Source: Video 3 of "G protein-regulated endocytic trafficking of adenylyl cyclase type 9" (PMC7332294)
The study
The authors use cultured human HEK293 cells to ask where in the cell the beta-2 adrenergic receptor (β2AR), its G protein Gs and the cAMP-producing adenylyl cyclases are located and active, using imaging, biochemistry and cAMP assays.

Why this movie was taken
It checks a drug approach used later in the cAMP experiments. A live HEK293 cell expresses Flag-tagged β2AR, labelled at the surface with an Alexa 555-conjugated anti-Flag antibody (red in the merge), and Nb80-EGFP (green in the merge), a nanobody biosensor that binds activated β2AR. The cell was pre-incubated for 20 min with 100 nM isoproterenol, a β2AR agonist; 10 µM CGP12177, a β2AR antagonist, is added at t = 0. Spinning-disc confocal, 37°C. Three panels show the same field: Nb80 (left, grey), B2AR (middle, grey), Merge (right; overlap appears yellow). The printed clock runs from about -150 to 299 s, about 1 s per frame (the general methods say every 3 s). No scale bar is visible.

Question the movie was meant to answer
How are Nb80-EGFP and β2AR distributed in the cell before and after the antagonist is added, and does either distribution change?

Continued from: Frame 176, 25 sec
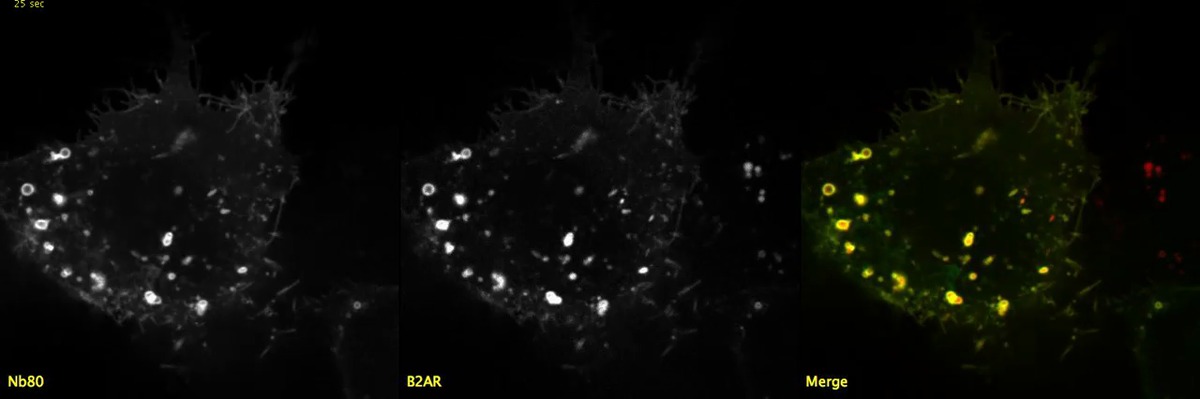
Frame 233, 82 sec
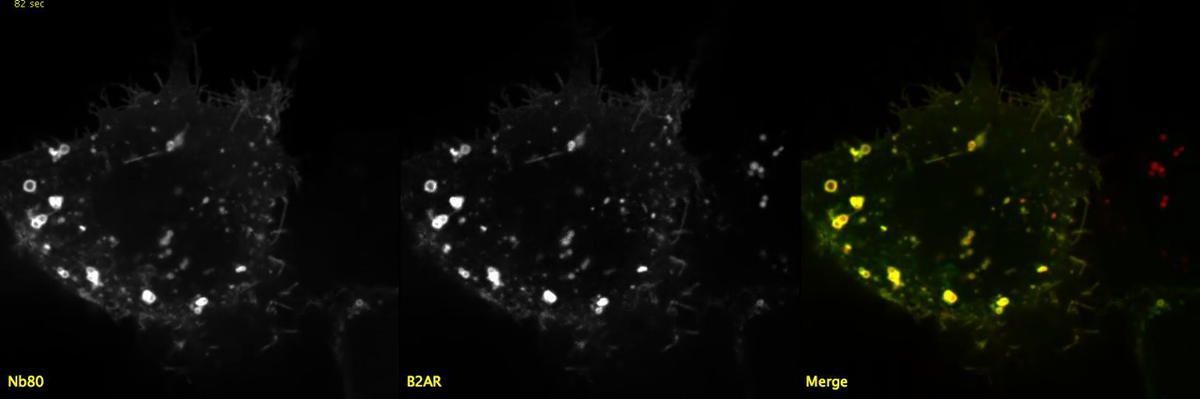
CGP12177 begins to silence surface β2AR in this interval. Nb80 relative to receptor on the protrusions stays level until about 50-60 s and then slips, by about a tenth at 82 s, along the upper, right and lower margins alike, while endosome rings keep their marker balance. Bleaching should not separate the two pools this way. The change is still slight by eye, and no cytosolic rise accompanies it. The delay fits slow exchange of isoproterenol; other work suggests Nb80 itself helps close a lid over the ligand site and slows agonist dissociation (PMC8715506). Endosomal persistence fits a poorly permeant antagonist, but the time is short.

The top endosome group sharpens and lengthens its tail into a long, straight process by about 63 s, with both markers along it. This fits a tubule carrying active receptor, perhaps drawn out by a microtubule motor. Its link to the group dims at 82 s, though nothing moves away.

A finer process runs from a left-hand endosome toward the compartment above it, while the lower-left cluster compacts and briefly extends a thin projection around 63 s. The receptor-rich lobe becomes less distinct late, probably by rotating, although mixing is possible.

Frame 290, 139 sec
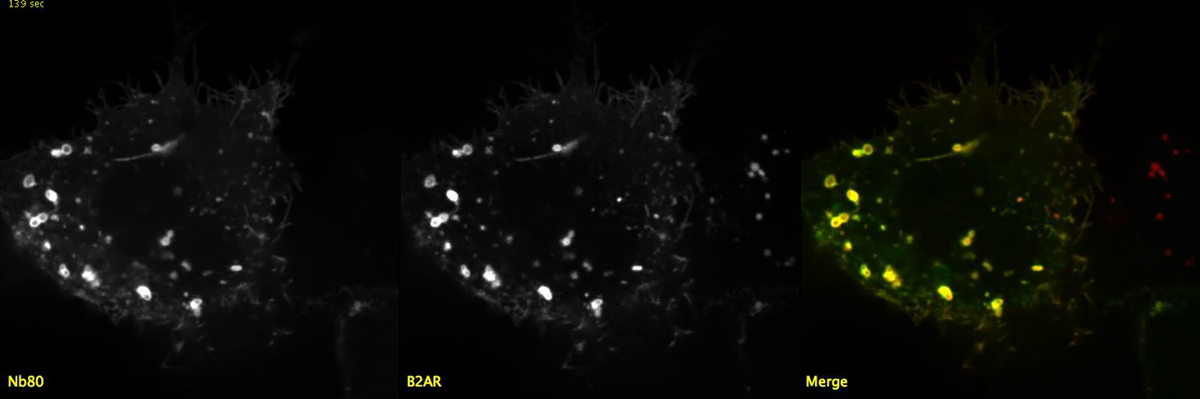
Β2AR stays active on endosomes 139 s after CGP12177, while the surface pool is clearly inactivating. Nb80 relative to receptor on the upper, right and lower protrusions has fallen by about a quarter since the drug began to act, and endosome rings keep theirs. Because the labelled receptor stays on the same membranes, this fits antagonist replacing isoproterenol there and letting sensor go. The Nb80 haze around the left-hand endosomes brightens only in step with receptor haze, so it does not report freed sensor; Nb80 over the probable nucleus is just starting to edge up.

The top endosome's long tubule still carries both markers and runs unbroken to its ring from about 89-99 s on, so it is not a detached carrier. The receptor-rich lobe on the lower group reappears by about 90 s, favouring rotation over mixing. A left-hand endosome draws up to a point by 120 s and rounds again by 139 s, perhaps through brief pulling on its membrane, so endosomal remodelling continues with antagonist present.

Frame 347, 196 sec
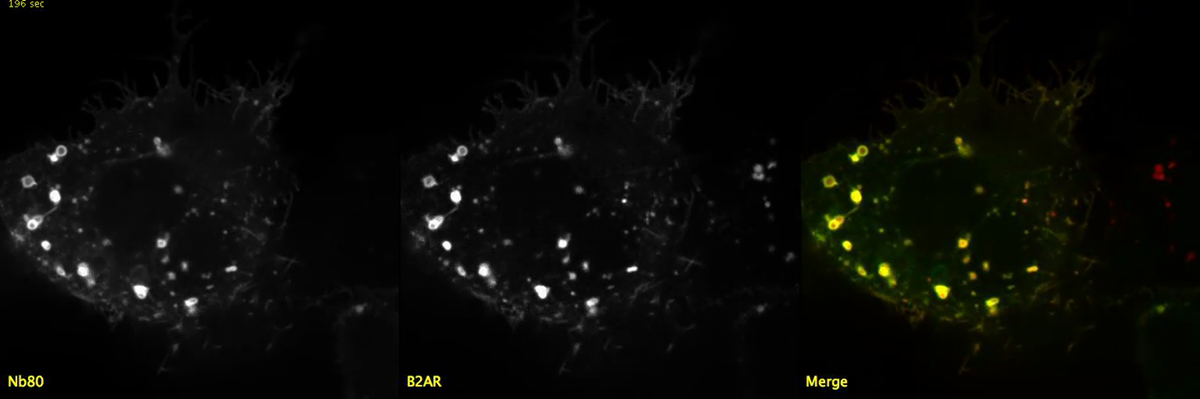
Β2AR remains active on endosomes 196 s after CGP12177, while surface receptor goes on inactivating: protrusions on all the visible margins have lost about 30% of their Nb80 relative to receptor, whereas endosome rings keep theirs. Diffuse Nb80 over the probable nucleus begins to rise while receptor haze there stays flat, which fits sensor freed from the surface spreading through the cell. The haze around the left-hand endosomes still rises in both markers and says little.

The left-hand pair of rings blurs into one oval at about 164-189 s but shows two lumens again by 193-196 s, so overlap explains it better than fusion. The thin process from this pair touches the tail of the compartment above until about 174 s; as that compartment rounds up, the tip is left free, suggesting a tubule rather than a bridge. The top endosome's long tubule dims in both channels as its ring turns, yet keeps its Nb80, unlike the surface. The endosome below the probable nucleus becomes slightly receptor-rich from about 183 s. The Nb80 patch above the lower group now resolves into a ring with little labelled receptor, so it is probably membrane rather than loose sensor.

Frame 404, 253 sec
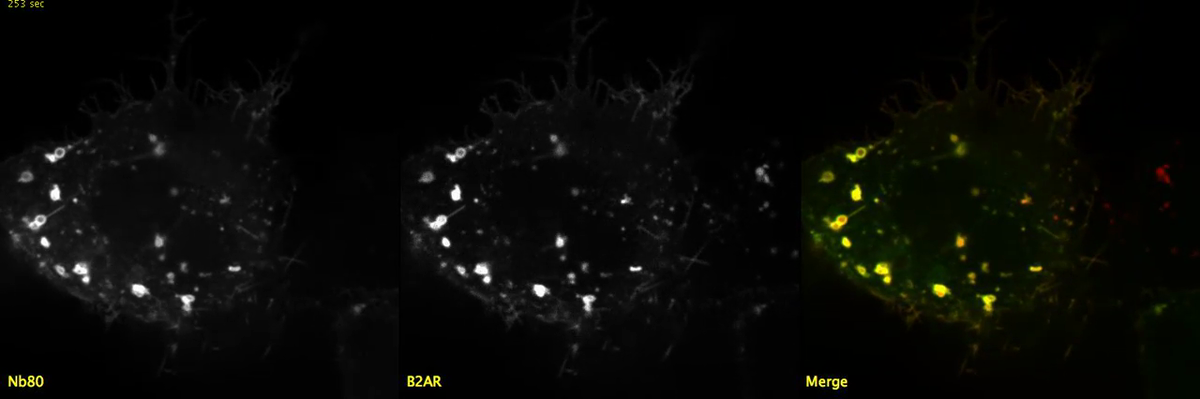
Β2AR activation keeps diverging by compartment: most endosomes still hold strong Nb80 with receptor at 253 s, while surface protrusions have lost over a third of theirs relative to receptor. Diffuse Nb80 over the probable nucleus has climbed by about a tenth since 100 s, with no matching rise in receptor haze, so sensor is being freed rather than bleached. This fits CGP12177 displacing isoproterenol at the surface but reaching endosomal receptor poorly. The endosome below the probable nucleus stays somewhat receptor-rich; limited drug entry there or rotation of a receptor-rich face could explain it.

The two rings of the left-hand group stay separate, and their straight process persists in both channels with its tip free, as expected of a tubule. The compartment above grows a short finger by about 229-234 s, possibly a new tubule, so endosomal membrane remodelling continues without requiring receptor inactivation.

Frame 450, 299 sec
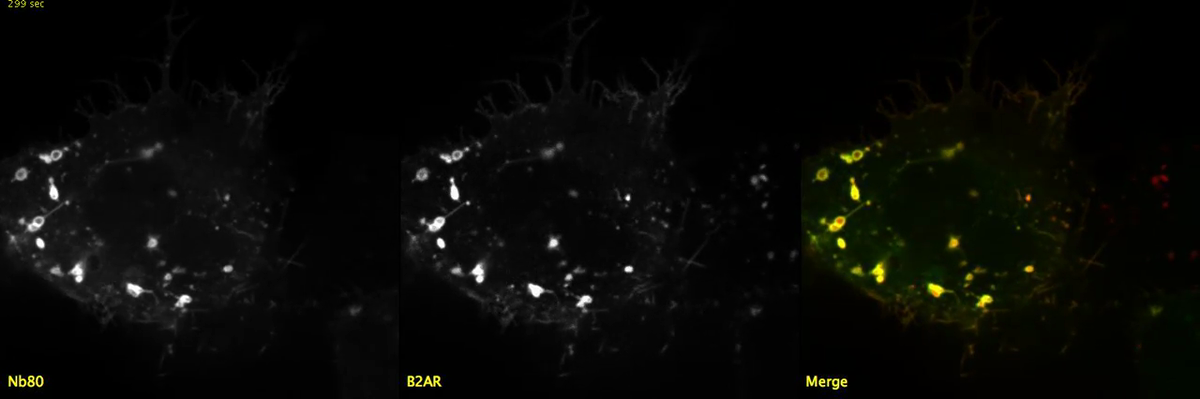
Five minutes after CGP12177, β2AR remains active on most endosomes, while the surface pool is substantially inactivated. Protrusions have lost about 40-45% of their Nb80 relative to receptor, but endosomes only a few percent, and diffuse Nb80 over the probable nucleus is still rising, now about 16% above its low point near 100 s. Surface antagonism is therefore slow and unfinished, with poor drug access to endosomes the likeliest reason for the difference. In the companion alprenolol recording, Nb80 on receptor-bearing puncta nearly halves within the same time, so endosomal sensor can let go when an antagonist reaches it. The endosome below the probable nucleus stays mildly receptor-rich.

Active endosomes keep forming tubules. The finger on the left-hand compartment lengthens into a neck with a bead at its tip by 299 s, somewhat richer in receptor than its base and possibly a carrier beginning to bud. The straight tubule below reaches a small vesicle by about 290 s, but contact need not mean fusion. A thin process grows from a lower endosome toward its neighbour from about 265 s. The top endosome's long tubule is still faintly visible and keeps Nb80.

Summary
Isoproterenol holds β2AR in the conformation that couples to Gs and drives cAMP production. Nb80 binds that conformation from the cytosol, so Nb80 on receptor-bearing membrane reports activation there. From -150 s to drug addition, β2AR was active both on the plasma membrane with its protrusions and on endosomes, many of them bright rings in clusters. Nb80 slipped slowly relative to receptor on both pools alike, probably by bleaching. Endosomes rolled, regrouped and extended tubules, some of which retracted (-99 to -91 s). Focus shifts near -16 to -10 s and at 24 s changed both markers; an Nb80-only blur at -141 s lasted one frame.

For about 50 s after CGP12177, neither pool responded. Surface Nb80 relative to receptor then fell steadily: by about a tenth at 82 s, a quarter at 139 s, 30% at 196 s and 40-45% at 299 s. Endosomes changed by only a few percent. Diffuse Nb80 over the probable nucleus rose by about 16% between 100 and 299 s while receptor haze stayed flat. Antagonist replacing isoproterenol at the surface and freeing sensor would explain both, and a hydrophilic antagonist reaching the endosome lumen poorly would explain the endosomes. These kept forming tubules, so membrane remodelling continued throughout.

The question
Before antagonist, Nb80 and β2AR largely overlapped on endosomes and the cell surface (-150, -109 and -9 s). Afterwards, β2AR stayed on both membranes. Nb80 stayed on most endosomes but left the surface gradually, and its diffuse pool rose (compare -9 and 25 s with 139-299 s). At 299 s the contrast between protrusions and endosomes is plain in the merge.

The movie answers the question well for this cell. Endosomal persistence is clear; surface loss is clear but gradual and unfinished at five minutes. The two pools share the same illumination and equally dim internal vesicles keep most of their Nb80, so bleaching cannot explain the difference. In the companion alprenolol recording, Nb80 on receptor-bearing puncta nearly halves by 299 s as diffuse Nb80 rises, so persistence here depends on the antagonist. One cell without a vehicle control still cannot prove that the drug stays out of every endosome.

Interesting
1. Endosomal tubules carry Nb80 as well as β2AR (-99 s; long tubule from 63 s), and the long tubule keeps its Nb80 while the surface loses it. Receptor may therefore remain active while entering recycling exits. I am confident of the co-labelling, but not of recycling, since no detachment was established. Test with retromer or SNX27 markers and depletion, with fast volumetric imaging.

2. A receptor-rich, Nb80-poor lobe stayed beside an Nb80-richer endosome before and after drug addition, while a few ring-like membranes carried Nb80 with little labelled receptor (-76 s; 159-196 s). The first may hold inactive receptor or receptor on internal vesicles beyond Nb80's reach; the second may hold receptor that the surface antibody never labelled. The differences are clear, the causes are guesses. Test with Rab5, Rab7, HRS and Golgi markers, correlative electron microscopy and a total-receptor tag.

3. Surface inactivation began only after about 50-60 s and then ran for minutes. Nb80 loss from puncta in the alprenolol recording also began late, at about 80 s, so poor drug access need not be the cause. Slow agonist exchange, or Nb80 closing the ligand site over its agonist (PMC8715506), would fit, as would slow mixing. I am fairly sure of the delay. Test by TIRF at several Nb80 expression levels, with vehicle, faster perfusion and agonist washout, alongside a cAMP sensor.

